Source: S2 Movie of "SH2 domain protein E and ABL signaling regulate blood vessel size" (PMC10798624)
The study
The authors make zebrafish mutants for she, a gene expressed in vascular endothelium and enriched in arterial vessels, and test what She and Abl kinase signalling do in blood vessel development, in embryos and in cultured human endothelial cells.

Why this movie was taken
It is part of the basic description of the mutants. It shows the tail region of a she ci26 mutant embryo (7 bp deletion, predicted early frameshift) at 4 days post-fertilization, from a cross of heterozygous parents. kdrl:GFP (green) marks vascular endothelial cells; gata1:dsRed (red) marks blood cells, mainly red blood cells. It is a single-panel confocal recording of 240 frames. Frame interval, total duration and scale are not given, and no clock or scale bar is visible in the two frames checked. A companion movie (S1) shows a wild-type sibling at the same stage.

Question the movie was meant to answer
What is the state of blood circulation in the tail vessels of a she mutant embryo at 4 days?

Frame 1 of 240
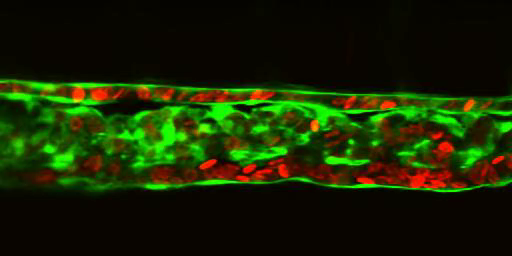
The tail circulation is a simple loop. The heart drives blood down the caudal artery, and blood returns through the caudal vein and its plexus, a mesh of venous channels. In zebrafish of this age the tissue around that plexus also houses blood stem and progenitor cells. Endothelial cells, marked by kdrl:GFP, line every vessel and must hold the lumen open against pressure while staying sealed to one another. She is expressed in this endothelium, most strongly in arteries, so losing it might alter the artery's calibre or wall and therefore flow; the gata1:dsRed red cells serve as natural tracers of that flow.

In this mutant the basic plan has formed. The caudal artery is a continuous, open tube with red cells along its length, so it has a lumen connected to the circulation at some point. Below it, endothelial cells weave the plexus, and red cells crowd the wide ventral venous channel. Some cells are sharp ovals while others are faint or slanted, which could reflect movement during the scan, or simply depth and orientation. One frame cannot tell flowing blood from stalled blood, nor show whether the artery is abnormally wide without the wild-type sibling. Whether individual cells change place in the next frames will decide the first point.

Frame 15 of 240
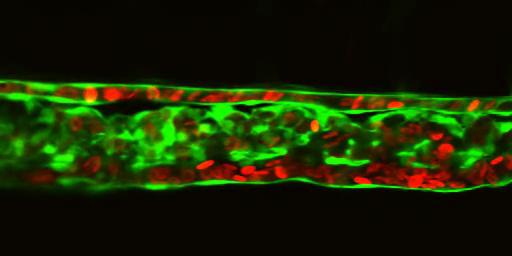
Blood in this mutant's caudal artery is moving, but the red cells creep rather than stream. They advance as one file, keeping their order, and the leading bright cells cover only about one cell width over the interval, at a steady pace with no visible beat. Cells further along the artery advance less, so the file closes up slightly, as if driven against downstream resistance; plasma escaping between cells or a yielding wall could also explain this. Several cells in the ventral vein drift slightly the opposite way, as expected if the loop is connected, while most cells within the plexus stay put, probably lodged in side channels with little pressure drop.

The sharp, slanted cells keep their shapes as they move, so orientation and depth explain them better than the scan blur I raised earlier. Without a frame interval, this could be sluggish flow or one brief phase of a heartbeat; a later surge, pause or reversal would distinguish them.

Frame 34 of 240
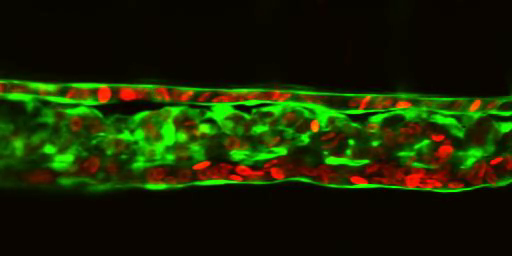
The heart, or pressure still stored in the arterial wall, is still pushing blood tailward in this mutant, but the push is fading. The two brightest arterial red cells advance about another cell width, with smaller steps late in the interval, while cells midway along go roughly half as far. The most distal bright one almost stops and briefly seems to slip back by a small fraction of its width. That gradient persists, so blood entering upstream must go somewhere: into a slight stretch of the wall, past the cells as plasma, or out through branches not seen here. The bright cells nearly span the lumen, so crowding probably adds resistance. Cells in the ventral vein creep the opposite way. Most plexus cells stay put, but one dim red cell slides out from behind endothelium beneath the distal artery, so some side channels do carry slow flow.

There is no surge yet. The slowing fits the falling phase of a heartbeat sampled finely, or weak flow running down. The upstream cell of the bright pair loses its green overlap as it moves, so that was probably adjacent endothelium rather than the blood cell's own kdrl:GFP.

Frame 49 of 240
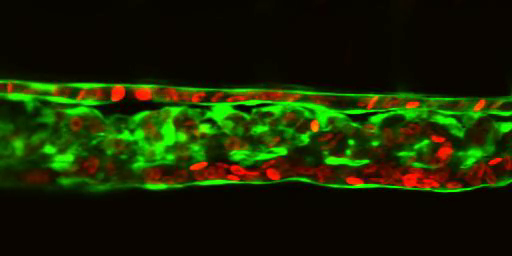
The push on this mutant's arterial blood is being renewed after the low point of the last interval. The two brightest red cells start slowly, speed up by about half and then hold the faster pace, covering about one cell width tailward, while another red cell follows into view from upstream. The more distal arterial cells are almost still at first and start moving only partway through, ending with about a third to two-thirds of that advance. Cells in the ventral vein also speed up late as they creep back toward the heart.

This order fits a weak heartbeat pulse reaching the tail, delayed and damped by a yielding artery and crowded cells, then passing through to the vein. In the wild-type sibling movie, arterial flow plainly swells once every 33 frames, so a fall and recovery over this many frames is what one beat would give. A slow change in driving pressure could look similar, and the wall shows no measurable widening that would confirm stretch. Most plexus cells still do not travel, so the visible return is largely along the ventral channel. A repeat of this slow-then-faster pattern would support a heartbeat.

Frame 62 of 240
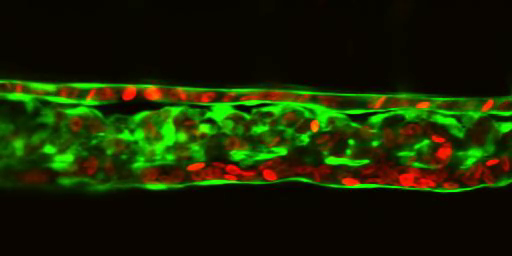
The red cell column in this mutant's caudal artery now moves almost as a unit. The upstream bright cell advances just under one cell width, and the second of the pair, the mid-artery cells and the distal cells travel most of that distance. The upstream cells ease slightly after the last surge while the distal ones are still gaining speed, so the push reaches the far end late. The strong falloff seen earlier has mostly gone, so blood entering this segment is now nearly matched by blood leaving it. Probably the slack has been taken up, whether by slight wall stretch or by cells packing closer. The two bright cells do still draw together.

Cells in the ventral vein creep toward the heart by a tenth to two-fifths of the arterial distance, averaging about 30 percent. A wider return channel would carry the same volume at lower speed, though unseen paths could also share it. Most plexus cells remain in place.

The easing is mild, so this could be the tail of one damped pulse or simply continuous weak flow. The second bright cell gains kdrl:GFP overlap as it moves, again probably from endothelium it passes.

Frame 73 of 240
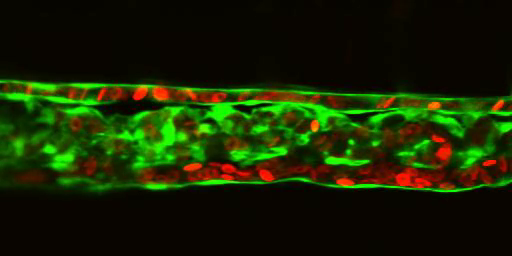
Transport through this mutant's caudal artery is now nearly uniform along its length, and it swells again mildly. The upstream bright red cell and the most distal ones advance by similar amounts, most of a cell width, and the upstream cells gain a little speed toward the end, about thirty frames after the previous upswing. The falloff along the vessel has essentially gone. Because the endothelial walls keep their spacing, there is no sign that this segment is still filling.

The second bright cell lags the one behind it, so the pair closes up again, yet cells far downstream keep pace with the upstream one. That makes drag on a large cell close to the wall more likely than packing of the whole column, which I suggested earlier.

Red cells in the ventral vein keep creeping heartward, at roughly a quarter to half the arterial distance, while bright cells in the plexus scarcely move. The loop is perfused, but unevenly. A second gentle upswing at about one sibling beat's spacing favours a damped heartbeat, though a slow drift in pressure is still possible.

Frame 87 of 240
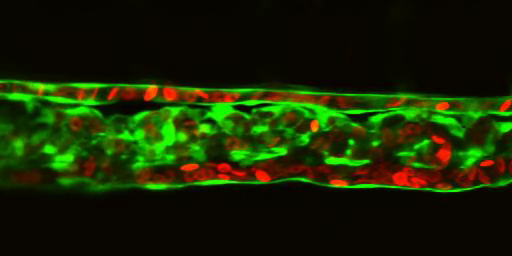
The push on this mutant's arterial blood eases again. The upstream cells and the bright pair still advance a little under one cell width without stopping or reversing, but they lose about a quarter of their speed, as the falling phase of a damped pulse would produce. The most distal cells cover about two-thirds to three-quarters of that distance and slow as well, so the falloff I called essentially gone has partly returned. The wall does not visibly widen, so small differences in the cells' depth and position across the lumen could explain this as well as slight filling.

The second bright cell narrows as it moves, and a slanted cell farther along fades, so cells are probably turning or shifting out of the optical plane. The first bright cell gains kdrl:GFP overlap as it nears the second's earlier position, supporting endothelium as its source.

Red cells in the ventral vein creep heartward by roughly a third of the arterial distance. Most plexus cells stay lodged, but the lower of two bright distal cells has sunk about half its width toward the vein since the recording began, so that channel drains slowly.

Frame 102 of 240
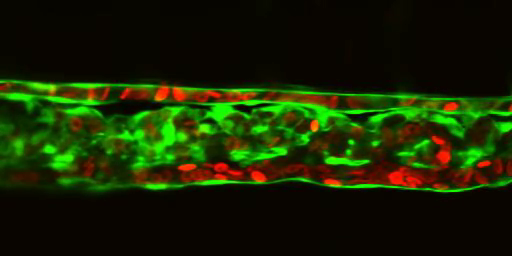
The push behind this mutant's arterial blood picks up again: red cells creep at first, then move one and a half to two times faster late in the interval. The upstream cells advance about one cell width, and some mid-artery cells slightly more. A bright distal cell covers roughly two-thirds to three-quarters of that, barely moving early and making most of its advance late. Red cells in the ventral vein also gain more of their small heartward shift late.

This is the third upswing after a slack phase, and the upswings come about thirty frames apart, close to the 33-frame beat of the wild-type sibling. That makes a damped heartbeat the best explanation, with flow that swells and eases but does not stop upstream. The walls show no clear stretch, so the pulse appears to arrive as faster transport rather than as a visible widening.

The second bright cell narrows further and lags the one behind, consistent with turning or leaving the optical plane. Most plexus cells stay lodged, but the two bright distal ones continue to sink slightly, so most, not all, of the visible return is along the ventral channel.

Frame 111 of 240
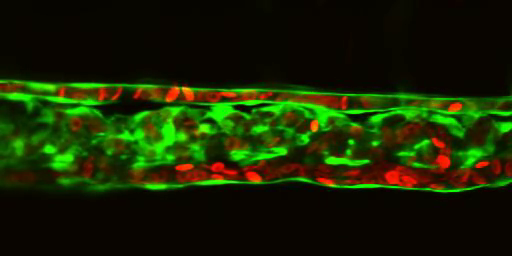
The pulse peaks: red cells in this mutant's caudal artery move faster than at any time so far. The upstream cells, the bright pair and a thin mid-artery cell each move most of a cell width tailward in only nine frames, with no stop or reversal.

The most distal bright cell does the opposite. It slows just as the cells upstream surge and covers only about two-fifths of their distance. Over the same frames the two bright distal plexus cells drop toward the ventral vein, the lower one by roughly a third of its width, and red cells in the ventral vein speed up to their fastest yet, more under mid-artery than toward the tail. This suggests that part of the pulse leaves the artery before the far end and short-circuits through the plexus to the vein, although no cell is seen crossing out of the artery. Slight wall stretch remains an alternative, but the wall spacing does not change measurably.

The bright pair lean together against the dorsal wall and gain kdrl:GFP overlap there, probably from endothelium they press against. Most other plexus cells stay lodged.

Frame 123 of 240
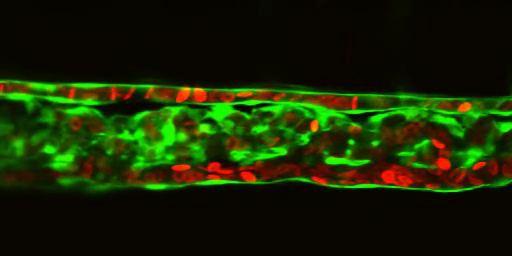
The pulse has passed, and red cells in this mutant's caudal artery advance tailward together again, each about one cell width at a gentler pace, so blood entering this segment is nearly matched by blood leaving it. The distal bright cell regains speed as the upstream cells ease and now keeps up with them and with the thin mid-artery cell. A short circuit that always took the same share would hold distal cells back consistently, so if blood is diverted it is mainly during the surge.

A flat cell ahead of the bright pair travels about half farther. It probably rides nearer midstream, while the large pair drag along the dorsal wall. The second of the pair broadens again, supporting turning or a shift in depth.

Red cells in the ventral vein creep heartward by roughly 45 percent of the arterial distance, now also toward the tail. The lower bright distal plexus cell sinks a little further and has almost reached the ventral channel, while most plexus cells remain lodged.

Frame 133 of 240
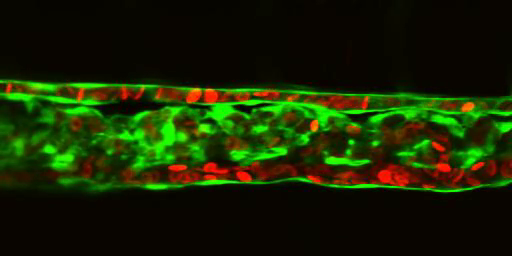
A smaller surge runs through the upstream part of this mutant's artery, and again the far end does not share it. The upstream cells, the bright pair and the thin mid-artery cell each advance a little under one cell width, fastest early on. The most distal bright cell comes to a standstill over those same frames, then makes most of its move late and covers only about 30 percent of their distance.

During the standstill the lower bright plexus cell drops by about a third of its width and flattens at the edge of the ventral vein, and the upper one follows by about half as much. Surging upstream flow, a stalled distal artery and a draining plexus at one moment again suggest that blood is diverted through the plexus near here during a pulse. Drag on a single distal cell would not explain the plexus movement, although the actual branch is not visible.

The flat cell again outpaces the pair by about half and slides past slower neighbours, supporting faster transport nearer midstream in depth. Red cells in the ventral vein creep heartward by roughly a third of the arterial distance. Most other plexus cells remain lodged.

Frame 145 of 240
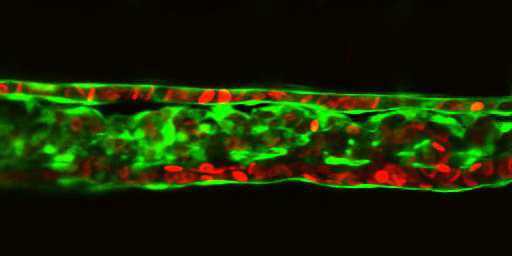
Between surges, the push reaches the far end of this mutant's artery much better. The upstream cells, bright pair and thin mid-artery cell each move most of a cell width tailward at a nearly even pace, while another bright red cell enters from upstream. The most distal bright cell, which stood still last time, now moves steadily and covers roughly three-quarters of their distance.

The two bright distal plexus cells barely move over the same frames. Their pause together with the distal artery's recovery fits the idea that blood is diverted through the plexus mainly during a surge, and it does not undo their earlier descent.

The flat cell no longer outpaces the pair, so it probably turned or left the faster midstream position. The first of the pair loses kdrl:GFP overlap while the second gains some, again supporting endothelium as the source.

Red cells in the ventral vein creep heartward by about a quarter to a third of the arterial distance, slowing as they go.

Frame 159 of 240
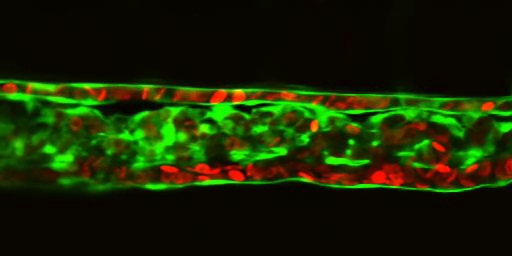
This is a slack phase: the heart's push still carries this mutant's arterial red cells tailward without a pause or reversal, but upstream cells move about 15 percent more slowly per frame than in the last interval. The upstream cells and the flat cell each advance most of a cell width, and the red cell that was entering upstream is now fully in view. The most distal bright cell keeps up closely and gains speed late, so inflow and outflow of this segment are nearly matched while flow is low.

The second of the bright pair moves about a fifth farther than the first, opening the gap between them, even as its dorsal edge gains kdrl:GFP overlap. If that overlap reflects wall contact, contact is not slowing it, which weakens my wall-drag explanation for its earlier lag; changes in tilt or depth fit better. The thin mid-artery cell fades, probably leaving the optical plane.

Red cells in the ventral vein creep heartward by about a quarter of the arterial distance, slower than before, and the bright distal plexus cells hold still. Artery, vein and draining plexus thus slacken together, as expected if one pulse drives all three.

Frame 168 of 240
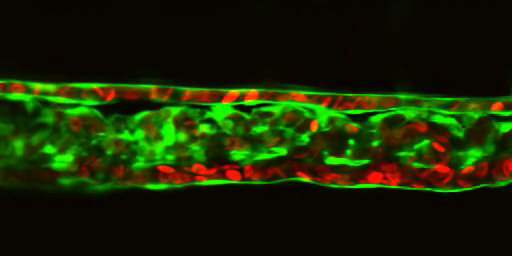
A new pulse arrives in this mutant's caudal artery. Red cells along the upstream and middle artery speed up together, the bright pair roughly doubling its pace by the end of the interval, and cells behind the pair also accelerate. That shared acceleration points to driving pressure. On top of it, cells differ in speed: the pair cover most of a cell width in nine frames, cells following them roughly two-thirds of that, and the most distal bright cell about three-quarters. The pair probably occupy a faster part of the lumen.

The distal cell begins to slow late, just as the upstream cells reach their fastest, and the bright distal plexus cells start to sink again, repeating the pattern of earlier surges.

The first of the pair leans farther over: its dorsal end advances more than its ventral end, which lies against the ventral endothelium. Drag at that wall could tilt it, restoring some support for the wall-drag idea I weakened in the last note, though turning in depth remains possible. It gains kdrl:GFP overlap at the dorsal edge.

Red cells in the ventral vein creep heartward by about a quarter of the pair's distance; most plexus cells stay lodged.

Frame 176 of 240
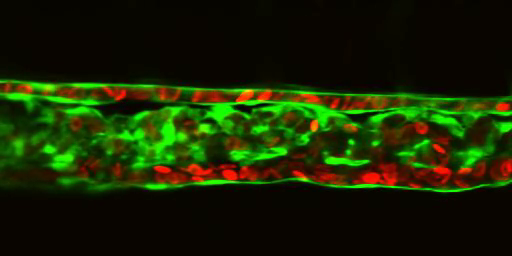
The pulse crests and starts to ease in this mutant's caudal artery, while the split into faster and slower red cells persists. The bright pair and the flat cell ahead of them each advance nearly one cell width in eight frames, while the cells behind them and the thin slanted cells just beyond the flat one cover about two-thirds to three-quarters of that. The common rise and fall reflects pressure, whereas fast cells lying between slower ones argues for different positions across the lumen, probably including depth.

The second of the pair now leans like the first, dorsal end leading. This fits shear from drag near the ventral wall, though turning remains possible. The most distal bright cell manages only about 40 percent of the pair's distance, again lagging during a surge.

Red cells in the ventral vein creep heartward by about a quarter of the pair's distance, a little faster than before. Both bright distal plexus cells sink slightly toward the vein. Another plexus cell changes from flat to round early on with hardly any travel, so it probably tumbles in place, perhaps nudged by the pulse; most others stay lodged.

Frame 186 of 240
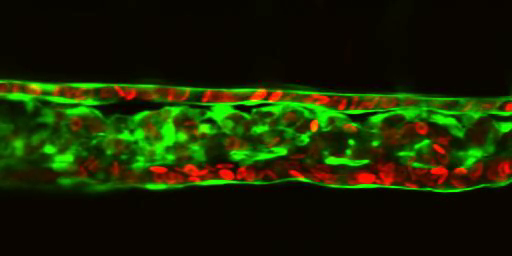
The pulse runs down in this mutant's artery. All tracked red cells keep moving tailward without a pause or reversal, but upstream cells lose about a third of their speed. The first of the bright pair still advances most of a cell width, while the second covers a little less, so their gap narrows. The cells following them manage about three-quarters of the first cell's distance, and the flat cell ahead drops back to about the same. Because the pair slow too, falling pressure explains most of this change; shifts between faster and slower positions across the lumen probably account for the differences that remain. The most distal bright cell covers less than half of the first cell's distance.

Upstream, one arriving red cell gains kdrl:GFP overlap near where another is losing it, again pointing to endothelium.

Red cells in the ventral vein creep heartward by roughly a quarter to 40 percent of the first cell's advance. The lower bright plexus cell, having sunk to the vein, now turns heartward and begins to move with the venous cells, so a cell I first called lodged has drained from the plexus. The cell that turned round stays where it is, as do most others.

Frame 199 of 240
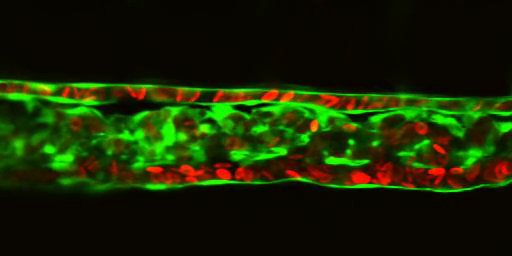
Between pulses, red cells in the upstream half of this mutant's caudal artery move as a nearly even train, slowly and without a pause or reversal. Most cells following the bright pair, the pair itself and the flat cell ahead each advance most of a cell width tailward. The followers' earlier lag has mostly gone, and the flat cell has regained its pace. Such exchanges fit red cells shifting between positions across the lumen better than fixed fast and slow lanes. The thin slanted cells ahead of the flat one cover about three-quarters of that distance, so the flat cell crowds up behind them.

The most distal bright cell leaves the view tailward, which shows that its lag was not permanent lodging. The second of the pair gains kdrl:GFP overlap while the first loses some, again pointing to endothelium.

Red cells in the ventral vein creep heartward by roughly a quarter to two-fifths of the arterial distance. The lower bright cell that came out of the plexus moves heartward among them. The upper one holds still during this slack phase, like most plexus cells.

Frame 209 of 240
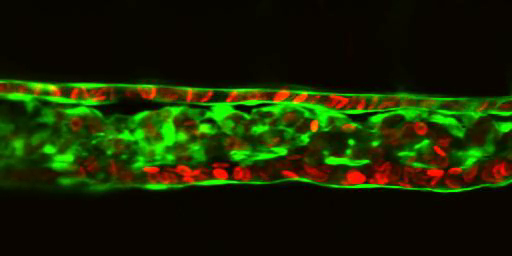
Another pulse lifts flow in this mutant's caudal artery: the upstream cells, the bright pair and the thin slanted cells gain about half in speed by late in the interval, each covering most of a cell width, with no pause or reversal. The thin slanted cells now nearly match the first of the pair, so their earlier lag was temporary. The crest comes roughly a beat after the last one, counting by the sibling's 33 frames.

The first of the bright pair is slightly slower than both its follower and the second, so one gap closes as the other opens. An upstream V-shaped cell becomes hooked and rounder as it travels, so it is probably turning, though two overlapping cells could look the same.

A red cell near the distal end covers only about two-fifths of the upstream distance and slows just as the upstream cells crest. The earlier laggard has left view, so the slowing belongs to this part of the artery during a surge rather than to one dragging cell.

Red cells in the ventral vein creep heartward by about a quarter of the arterial distance. The upper bright plexus cell sinks a further step as the pulse passes, and the lower one moves on along the vein; most others stay lodged.

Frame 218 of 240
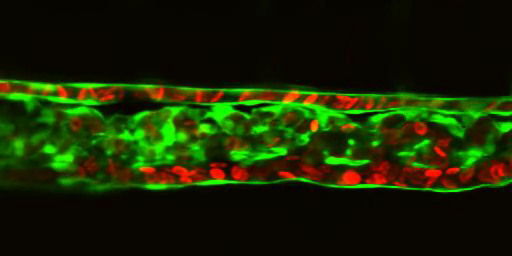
The pulse eases in this mutant's artery, and transport is again fairly well matched along the segment. The upstream cells and the bright pair advance most of a cell width, losing speed as they go, while the thin slanted cells ahead cover about four-fifths of that. A slanted cell near the distal end, which lagged during the surge, now manages about four-fifths or more. Distal slowing therefore comes and goes with the pulse, which argues against a constant loss of blood there but fits diversion during surges.

The first of the bright pair gains kdrl:GFP overlap as it nears the position where the second had shown it, again pointing to endothelium. A few mid-to-distal arterial cells dim, probably by shifting in depth.

Red cells in the ventral vein creep heartward by about a quarter to nearly half of the arterial distance, and the cell that drained from the plexus travels with them. One plexus cell beneath the artery becomes thinner without travelling, probably turning in place, while most others stay lodged.

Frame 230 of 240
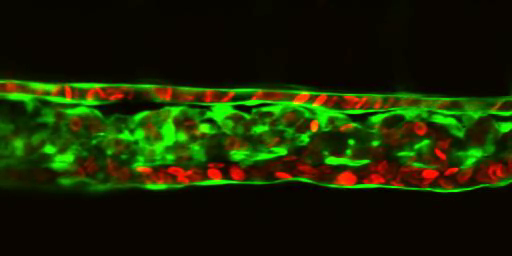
Flow in this mutant's artery passes through another slack phase and begins to recover late, with no pause or reversal. The bright pair and the cells just behind them advance most of a cell width and nearly keep their spacing. The thin slanted cells ahead cover roughly four-fifths of that distance, while the small slanted cell near the distal end manages about half. Distal cells can therefore lag outside a surge too, so diversion during pulses cannot be the whole explanation; position across the lumen or slight filling may add to it.

An upright cell near the upstream end covers about two-thirds of the pair's distance and narrows as it goes, so it is probably turning while drifting into slower flow near a wall.

Red cells in the ventral vein creep heartward by about a third of the arterial distance. Most plexus cells stay lodged, but the upper bright distal cell edges further down the channel its lower neighbour took to the vein, so slow drainage continues there.

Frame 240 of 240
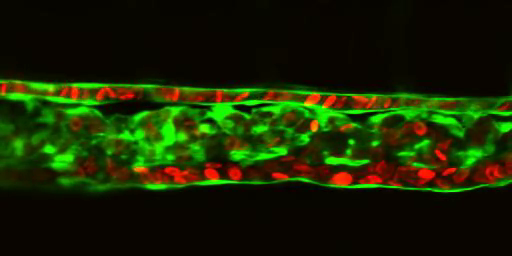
The mutant's tail loop stays perfused to the end of the recording, with a last mild upswing about one sibling beat after the previous crest. The bright pair and most mid-artery cells advance most of a cell width, and another red cell enters upstream. The upright upstream cell still lags at roughly 60 percent of that, so the one behind closes up, and the far distal slanted cell manages about half. In the first of the pair, kdrl:GFP overlap shifts from its dorsal to its ventral edge, again indicating contact with, or optical overlap from, endothelium.

Red cells in the ventral vein move heartward by about a quarter to two-fifths of the arterial distance, among them the bright cell that came out of the distal plexus. The upper bright plexus cell is still sinking, and most others remain in place.

The movie shows connected forward circulation without lasting stasis, and the heartbeat serves as a clock where frame times are missing. Upstream arterial cells advance about two cell lengths per beat, against roughly twelve in the wild-type sibling, so calling the push weak is fair for this embryo. That assumes similar magnification and that the swells are heartbeats; one embryo cannot say how typical it is.

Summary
The heart sends blood tailward through the caudal artery, and the plexus and ventral caudal vein return it. In this she mutant the loop is connected and perfused from frame 1 to 240; real times are unknown. gata1:dsRed red cells move in near single file between continuous kdrl:GFP endothelial walls whose spacing stays constant within about 2 percent. The bright upstream pair crosses nearly half the visible artery. Its flow is not even: upstream speed swells and eases by up to about twofold, with main crests near frames 42, 73, 106, 169, 206 and 237 and a smaller one near 126. Ventral vein cells move heartward at about 30% of arterial speed and swell with the artery, most clearly at frames 102–133. Most plexus cells stay put, but two bright distal ones do not. The lower sinks about two cell widths, in steps that match arterial surges, and joins the vein by about frame 186; the upper sinks more than one. A dimmer plexus cell beneath the artery drifts heartward about two widths.

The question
Tail circulation is present in this she mutant at 4 days but looks much weaker than in the wild-type sibling. Arterial blood flows tailward, venous blood returns, and both vessels are open. I see no complete collapse, lasting blockage or leakage of red cells in the imaged plane. The sibling's arterial flow pulses every 33 frames by three- to fourfold; the mutant's swells average about 32 to 33 frames apart, so they are probably heartbeats, though unevenly spaced. Per beat, upstream arterial cells advance about two cell lengths, against roughly twelve in the sibling, and venous cells move about twelve times less. This comparison does not need the frame interval if the swells are beats. The mutant artery is also about a third narrower from wall to wall. Magnification and optical plane are not verified, and this is one embryo of each genotype, so calibre and flow still need several genotyped embryos.

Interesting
1. A distal arterial red cell travels about two-thirds as far as the upstream pair by frame 186. At the surges near 106, 126, 169 and 206 the distal artery slows, to a standstill at 126, while distal plexus cells sink. This suggests that pulses are partly diverted through the plexus. Confidence is moderate for the timing, low for the cause, because no cell is seen crossing and earlier surges sped distal cells too. Fast volumetric imaging with plasma tracer would test it.

2. A gata1:dsRed cell overlapping kdrl:GFP stays fixed in the mid-plexus throughout. The sibling has similar fixed cells, so they are not a sign of mutant stasis. This could be a lodged red cell over endothelium or, speculatively, a blood progenitor retaining kdrl:GFP. Immobility is certain, identity is not. Three-dimensional imaging and a progenitor marker would help.

3. The mutant's heart apparently keeps a near-normal beat interval while flow per beat is about five- to sixfold lower. A narrower artery adding resistance, or weaker output per beat, would both do this. Confidence is moderate for the difference in flow, low for its cause. Timed heart and tail recordings in the same embryos would separate these.

